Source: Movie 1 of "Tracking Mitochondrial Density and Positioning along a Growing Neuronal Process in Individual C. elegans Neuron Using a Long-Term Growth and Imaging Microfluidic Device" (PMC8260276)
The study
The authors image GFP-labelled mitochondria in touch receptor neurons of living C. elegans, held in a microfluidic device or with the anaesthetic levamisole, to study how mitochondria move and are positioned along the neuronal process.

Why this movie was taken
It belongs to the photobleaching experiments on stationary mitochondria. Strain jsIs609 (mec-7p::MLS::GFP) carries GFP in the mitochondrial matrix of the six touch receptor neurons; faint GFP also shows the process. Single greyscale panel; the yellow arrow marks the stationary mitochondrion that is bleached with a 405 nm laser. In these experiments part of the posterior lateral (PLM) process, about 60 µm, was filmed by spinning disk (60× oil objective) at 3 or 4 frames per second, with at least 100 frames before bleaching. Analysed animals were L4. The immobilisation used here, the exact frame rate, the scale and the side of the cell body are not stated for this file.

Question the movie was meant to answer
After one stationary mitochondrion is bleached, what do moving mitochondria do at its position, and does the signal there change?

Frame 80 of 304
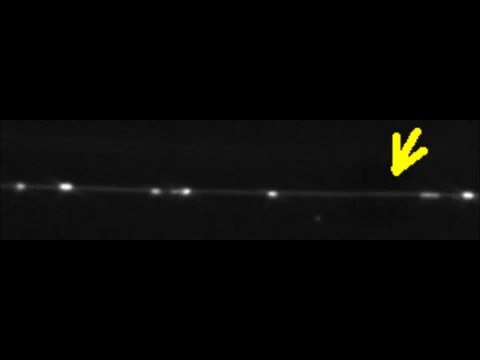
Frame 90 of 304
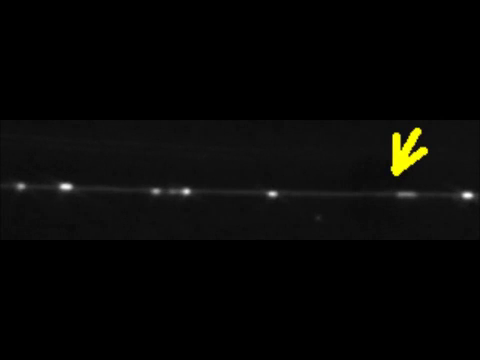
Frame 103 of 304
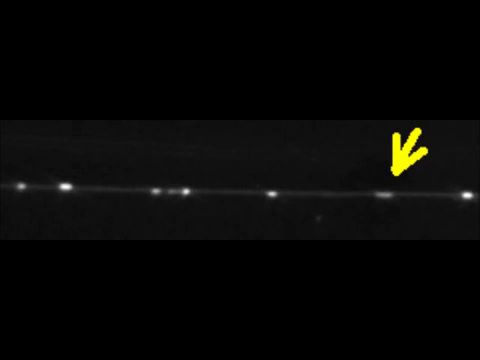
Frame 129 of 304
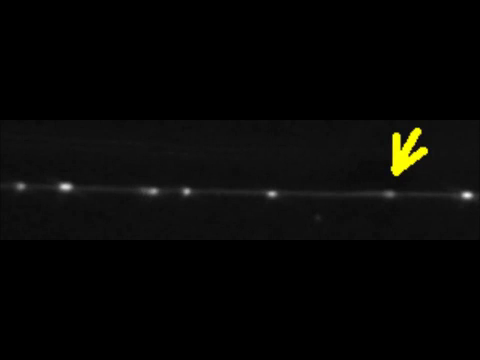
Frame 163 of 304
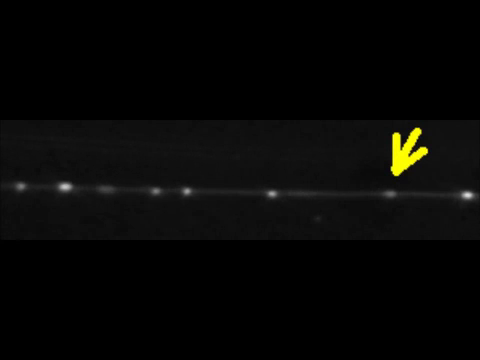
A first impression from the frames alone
Delayed, abrupt GFP transfer into the dark docked mitochondrion, followed by unequal division. Seen: the traveller overlaps the dark target for about 15 frames with no visible spread. By frame 113 signal lies behind the traveller's earlier trailing edge and ends where the target ended before bleaching; the frame-by-frame notes place the jump at frame 108. A longer, dimmer body leaves, and a stationary labelled spot lasts to frame 304. Known: the matrix is membrane-sealed, so GFP transfer needs inner-membrane fusion. Inference: contact alone is not enough, and a separate trigger or slow tethering step precedes fusion. The departing body may carry matrix from both partners. A recoiling, dividing traveller that happened to match the old outline remains possible.

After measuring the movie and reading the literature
Moving mitochondrion abruptly shares contents with bleached one
In one living worm's nerve process, a glowing mitochondrion slides across a bleached stationary one, stalls there briefly, then its glow suddenly spreads back over the bleached one's old outline, and a dimmer body moves on, leaving about two thirds of the glow behind.

The test that would settle this, a second-colour marker on the bleached mitochondrion or a fusion mutant, cannot be run on these files. What follows is one clear event in 3 bleached-target encounters, one per movie.

A stationary mitochondrion is bleached at frame 12 and leaves a faint ghost in place. A labelled mitochondrion separates from the large neighbour and glides leftwards over it. From about frame 92 to frame 107 they overlap in the image while the traveller's length hardly changes. Between frames 107 and 108 signal appears behind its trailing edge, up to the old right edge of the target, while its front dims; the total stays within 3%. The backward step, 4.4 px, is the only large one in frames 87-130, although ordinary forward steps reach 3.3 px. The neighbour does not change. Compression held part of the picture in frames 105-107, so the step took one to three frames. A dimmer body then leaves with about a third of the signal; a spot with about two thirds stays.

Matrix fusion followed by division explains this best, at about 85%. Against it, a stretching traveller fits nearly as well at frame 108 and as well or better later. For it, the edge lands on the old outline of a body that was still faintly visible, and Movie 2 shows a crossing in which signals only add and the traveller is not dimmed. A second event at frame 183, where a dim nub brightens beside a bright mitochondrion whose peak falls, fits exchange, but the total rises 18% in that frame, so it is weak. Three crossings of docked bright mitochondria show no clear jump, and Movie 3 is ambiguous.

The further inference, a trigger or slow tethering after contact, is not supported. The traveller is moving during most of the overlap and stalls for only 1-3 frames, and image overlap is not membrane contact. Time in seconds is unknown.

The paper plots this event as an 'anterograde split' (Extended Data Fig 3-2F, G) and discusses fusion-fission, though Movie 1 is captioned as a cross; the captions appear rotated. Extended Data Fig 3-1 does not bear on it. Abrupt recovery of bleached axonal mitochondria as others pass, mostly by combined fusion and fission and with fusion lost on dOpa1 knockdown, was published for Drosophila in 2016, and rare fusion per contact is in print. Only a frame-by-frame description of one worm event remains: a good example of known behaviour.

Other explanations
1) Recoil or stretch of the traveller alone, then fission (about 11%). For: stretch x1.3 fits frame 108 nearly as well (294 against 261) and later frames as well or better. Against: the far edge stays near 370 while the near edge lands on the old target edge; the backward step is the only large one; the dark body's residue was still in place.
2) Passage without exchange, leaving a fragment (about 3%). Against: the traveller's front drops from 558 to 339 in the frame where the target side rises. Movie 2 shows a plain crossing.
3) Focus, illumination, compression or splice artefact (about 1%). Neighbours do not change and the total is conserved; compression affects only the exact frame.
4) Refill from cytosolic GFP or import. Against: only a faint bump by frame 85, then a step when the traveller is on the site.

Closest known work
NEAREST: PMC4705540 (opened). Drosophila larval axons in vivo: bleached stationary mitochondria recover 'abruptly', always coinciding with passing moving mitochondria; 17 of 23 recoveries are combined fusion and fission; fusion events vanish on dOpa1 knockdown. Same: assay, partners, abrupt recovery, division. Differs: animal; sampled at 30 frames per minute, and the passages read give no frame-by-frame account of overlap before transfer. Left as new: only that description in one worm event.
PMC4798454 (opened): in cortical neurons one in 14 contacts gives fusion, and fission typically follows fusion; 'contact is not enough' is in print.
PMC3359327 (passages): fusion-then-fission pairs in HeLa cells and MEFs; cites kiss-and-run with separable outer and inner merger.
PMC3981180 (passages): contiguous mitochondria coupling without matrix exchange; cites Liu 2009 (not opened).
PMC8260276, the source (opened): same event plotted as a split.

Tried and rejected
- First Movie 3 profile followed a wrong path; redone, where known mitochondria and the bleach are seen.
- Movie 3 as a repeat: the body arrives at about frame 124, stays 8-9 px wide to about 177, then widens to 11-13 px over 10-20 frames; noisy total 10,000 to 12,000. Too gradual and noisy to call a transfer.
- Frame 183 as a clean second transfer: rejected, total not conserved (+18%).
- Crossings at x about 155, 66 and 20 as repeats: no clear jump.
- Two-body fit as proof: rejected, stretch is nearly as good.
- Frames into seconds: rejected, file rate relative to acquisition unknown.
- Leaving body's dimness as proof of mixed matrix: volume and focus not separable.
- Searches for lag between contact and matrix mixing: no directly comparable neuronal measurement found.

